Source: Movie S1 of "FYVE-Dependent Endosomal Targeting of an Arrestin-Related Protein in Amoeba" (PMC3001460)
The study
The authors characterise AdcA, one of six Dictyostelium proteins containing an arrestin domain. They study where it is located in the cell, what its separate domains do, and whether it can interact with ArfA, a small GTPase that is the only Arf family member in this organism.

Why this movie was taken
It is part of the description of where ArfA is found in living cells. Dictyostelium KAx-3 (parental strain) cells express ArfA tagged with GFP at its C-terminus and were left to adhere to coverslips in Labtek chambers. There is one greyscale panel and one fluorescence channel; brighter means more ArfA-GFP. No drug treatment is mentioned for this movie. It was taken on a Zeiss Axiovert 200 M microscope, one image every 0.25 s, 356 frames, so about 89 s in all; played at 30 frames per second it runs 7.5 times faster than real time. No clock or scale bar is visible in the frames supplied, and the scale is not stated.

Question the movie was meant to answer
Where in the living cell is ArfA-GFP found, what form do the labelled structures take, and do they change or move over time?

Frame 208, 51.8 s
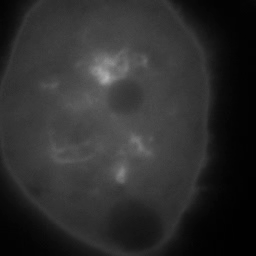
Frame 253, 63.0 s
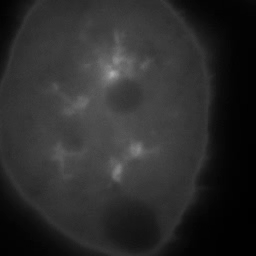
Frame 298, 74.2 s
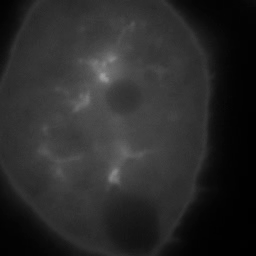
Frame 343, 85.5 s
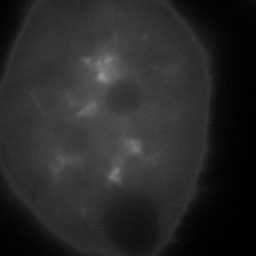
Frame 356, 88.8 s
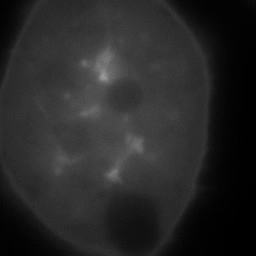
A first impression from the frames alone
A lasting ArfA-bearing tether thins and sharpens as two clusters separate and shortens as they approach, with similar bridges seen earlier. Seen: a strand joins the clusters from about 54 s to the end. It is straight and sharp at 54-58 s, short at 60-66 s, thick around 65-73 s, and drawn out again as the clusters separate after about 80 s. Less certain bridges link the same pair at about 18-20 s and 25-29 s, so the connection may be older than my notes say. Known: intercisternal and endosomal membrane tubules can be pulled by motors and recoil under tension. Inference: two organelle bodies may be one mechanically coupled compartment, with the tubule acting as a spring and perhaps a conduit. The alternative is two bodies sliding on a shared microtubule bundle lined with ArfA membrane.

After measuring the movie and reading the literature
Lasting ArfA-labelled bridge links two Golgi-like clusters
In one living amoeba, two patches carrying a Golgi-associated protein are joined by a bright strand for about 35 seconds; it did not measurably narrow when the patches moved apart, though it dimmed as they finally separated, so whether it acts as a spring is undecided.

Golgi elements often put out membrane tubules, and in vertebrate cells such tubules are thought to join separate stacks. The first reader noticed a strand between two ArfA-GFP clusters in a Dictyostelium cell and suggested that it acts as a spring, thinning as the clusters separate. The tests that would decide this (depth stacks, bleaching, severing, a microtubule label, a second cell) cannot be run on this movie. What follows is one pair in one cell.

The strand is real in projection. I tracked both clusters, followed the brightest path between them, and compared its weakest point with paths leaving the same clusters in other directions. From frame 217 to the end it passes the movie-wide 95% control in 140 of 140 frames. Stricter controls, drawn from the same frames and at the same spacing, leave 132 of 140 above 95% and 62 of 140 above 99%. Two bright bodies without a strand do not imitate it in a synthetic test, but haze contributes near closest approach. Bleaching, repeated frames and sharpness do not explain it.

Its history is partly as described. The links at 18-20 s and 25-29 s are mostly indistinguishable from controls. One clear bridge exists at 42-45 s and is lost. The lasting strand appears after the clusters have separated, near a smaller body and arm below the upper cluster.

Its mechanics are undecided. Fitted width shows no relation to spacing, and grows by a third at nearly constant spacing; blur would hide a change in true diameter. Signal per unit length gives opposite answers in the two phases. As the clusters approach, peak brightness is nearly flat (slope -0.10; a conserved strand would give about -1). As they separate after 72 s it falls (slope -0.75, interval -1.16 to -0.36), compatible with a strand of fixed content being drawn out, or with tilt or defocus. The strong rise of total signal with length is partly built in and I no longer count it as decisive. The two clusters' motions along the axis are not significantly coupled over the strand period, with one of five windows at p = 0.05.

I think a Golgi-type tubule bridging the two bodies is most likely (65%), with exchange of membrane or ArfA at its ends more likely than a closed spring. A shared microtubule track without continuity (20%) and overlap in depth (15%) remain.

The source paper reports ArfA tubules in this movie, and Figure 7 marks one between two clusters in frames 9-24, but not this strand. Tubular links between Golgi stacks are established elsewhere, and filamentous ArfA/Golgi membrane is known in Dictyostelium. This is a modest new example of a known behaviour.

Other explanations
1. Elastic tether of roughly fixed material (first reader). For: straight when apart; per-length signal falls during frames 290-356 with intervals that include the conserved-total value. Against: flat amplitude on approach; no measurable width change; width rises at constant spacing. Axial velocities of the two clusters: strand period r = 0.16, p = 0.40; before it 0.26, p = 0.23; frames 266-350 r = 0.37, p = 0.05, uncorrected for five windows; whole-image drift is too small to explain much. 15% (a sub-case of the 65%). Dimming by tilt or defocus of the upper cluster could also give the fall.
2. Bodies and ArfA membrane on a shared microtubule bundle with no continuity. For: straightness, small bodies before the bridge, a second straight tubule beside the dark compartment in frames 9-90. Against: no moving gap was seen. No tubulin label. 20%.
3. Overlap of arms at different depths, or haze. For: widefield, haze up to 15 at closest approach, only 62 of 140 frames above the strict 99th percentile. Against: persistence over 140 frames while spacing changes from 25 to 44 px. 15%.

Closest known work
Nearest: PMC3001460 (opened, passages and Figure 7): same movie, ArfA tubules including one reaching between two clusters. Left as new: the later strand of another pair, its 35 s persistence and its changing length, unreported there.
PMC6713163 (opened, passages): Golgi ribbon review; stacks extend tubules that tether and fuse into stable or transient connections, supported by FRAP and EM; it disputes that simple bridges are the whole story. Vertebrate; no signal-versus-spacing measurement in the passages read.
PMC2732982 (opened, passages): tubules between Golgi stacks in HeLa cells are lost on cPLA2alpha depletion, by EM.
PMC6299486 (opened, passages): live Dictyostelium with Arf1(ArfA)-GFP and a PtdIns(4)P probe; filamentous Golgi projections reach pathogen vacuoles; no bridge between two Golgi bodies in the passages read.
PMC4021352 and PMC4213061 (search abstracts only, not opened): motor tension on ER-to-Golgi carriers; PLD2 in Golgi tubules.

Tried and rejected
Thinning with spacing: no measurable relation, but the test is blur-limited. Continuous bridge from 18 s: not supported. My first conclusion that conserved material is rejected by the total-signal slope: withdrawn after splitting approach from separation. Motion coupling: not significant over the strand period; one of five windows at p = 0.05. Focus, bleaching and duplicate frames as the cause: not supported. Strand thick at 65-73 s: sigma there (3.3-4.0 px) is not larger than at other times; it is short and bright rather than wide.

